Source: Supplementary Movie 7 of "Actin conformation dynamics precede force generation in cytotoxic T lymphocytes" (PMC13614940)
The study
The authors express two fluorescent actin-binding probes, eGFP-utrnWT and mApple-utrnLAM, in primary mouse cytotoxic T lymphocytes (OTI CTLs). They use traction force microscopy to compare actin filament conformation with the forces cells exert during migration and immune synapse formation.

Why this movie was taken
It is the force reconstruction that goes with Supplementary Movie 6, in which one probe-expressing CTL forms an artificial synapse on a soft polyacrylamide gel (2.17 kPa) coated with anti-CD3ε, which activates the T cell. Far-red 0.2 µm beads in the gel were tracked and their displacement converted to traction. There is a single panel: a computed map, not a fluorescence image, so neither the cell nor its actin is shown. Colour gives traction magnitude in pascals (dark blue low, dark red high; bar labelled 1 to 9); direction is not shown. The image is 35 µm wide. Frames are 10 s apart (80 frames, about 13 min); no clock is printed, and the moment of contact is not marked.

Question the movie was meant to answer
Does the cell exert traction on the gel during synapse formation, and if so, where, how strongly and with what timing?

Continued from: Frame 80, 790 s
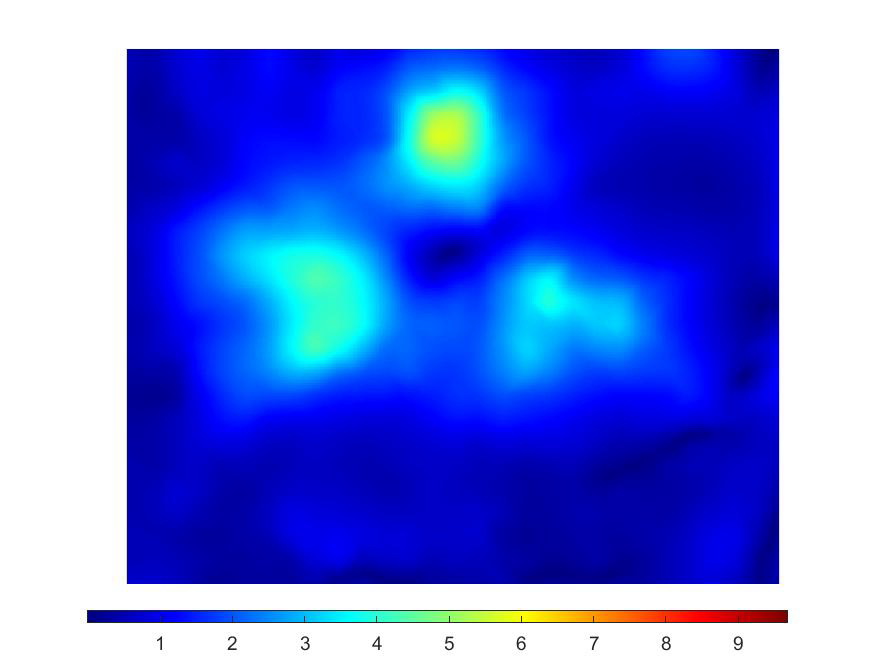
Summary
A CTL meeting anti-CD3ε engages its T cell receptor complexes. In other work, this signalling drives rim actin polymerisation and inward flow, with myosin II contraction; engaged receptors can transmit that drag to the gel (PMC4779853). This map shows only the transmitted force; contact, cell outline and bead direction below come from the paired recording of the same cell (Supplementary Movie 6).

The CTL touched down at 40 to 50 s and spread an actin ring, but carried no convincing load until about 170 s, when it began pulling at one patch of 2 to 2.5 Pa. By 240 s it loaded a ring about 9 to 10 µm across around a nearly force-free centre, as opposing inward drags would. Peak traction reached nearly 7 Pa by 320 s and 9 Pa at 420 s, and total load crested near 430 s. The ring opened into arcs and then three sites, which exchanged load, probably as local grip slipped and tension shifted; one site spiked to about 9.6 Pa at 560 s. All three weakened from about 570 s, held mostly at 4 to 7 Pa until about 720 s, then declined unevenly. At 790 s the CTL was still pulling, at up to about 6 Pa.

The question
The movie answers this for one cell. The CTL clearly exerts traction: an almost unloaded map becomes an organised, cell-sized pattern by 320 s. Force concentrates around a low-traction centre, first in a ring and then at three sites. It becomes detectable near 170 s, about two minutes after contact, and falls without full release by 790 s. The bead shifts are inward on all sides, so it is mainly a pull.

One cell cannot establish what is typical, and absolute values depend on the bead reference and reconstruction. In the paired recording the display ratio of utrnWT to utrnLAM signal rises as force builds (about 0.5 at 240 s to 1.3 at 440 s) but stays high while force falls, so in this cell the ratio does not simply track force.

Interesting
First, spreading precedes pulling, and force outlasts spreading: the footprint grows for two minutes without measurable load, then stops near 330 s while force climbs for another 100 s. Polymerisation may drive the first phase and coupling or myosin II the second. The timing is clear; the cause is a guess. Acute myosin and Arp2/3 inhibition during each phase would test it.

Second, the CTL shifts from a ring to three sites that exchange load, especially between 470 and 520 s. A connected actomyosin network may redistribute tension when one anchor slips. Imaging myosin II and CD3 with vector traction, then cutting one anchor by laser, would test it.

Third, force falls in two ways: from 570 s all sites weaken as the actin footprint shrinks, but after 740 s two sites fade beneath a footprint of steady area while one holds between 5 and 6 Pa. Retraction may contribute first and local grip loss later. One outer anchor also regains load at 640 s, where it had pulled before, suggesting that footholds can be reused. I am moderately sure of these patterns, given the map's smoothing, and less of the mechanism. Faster imaging with denser beads and labelled receptors would separate them.

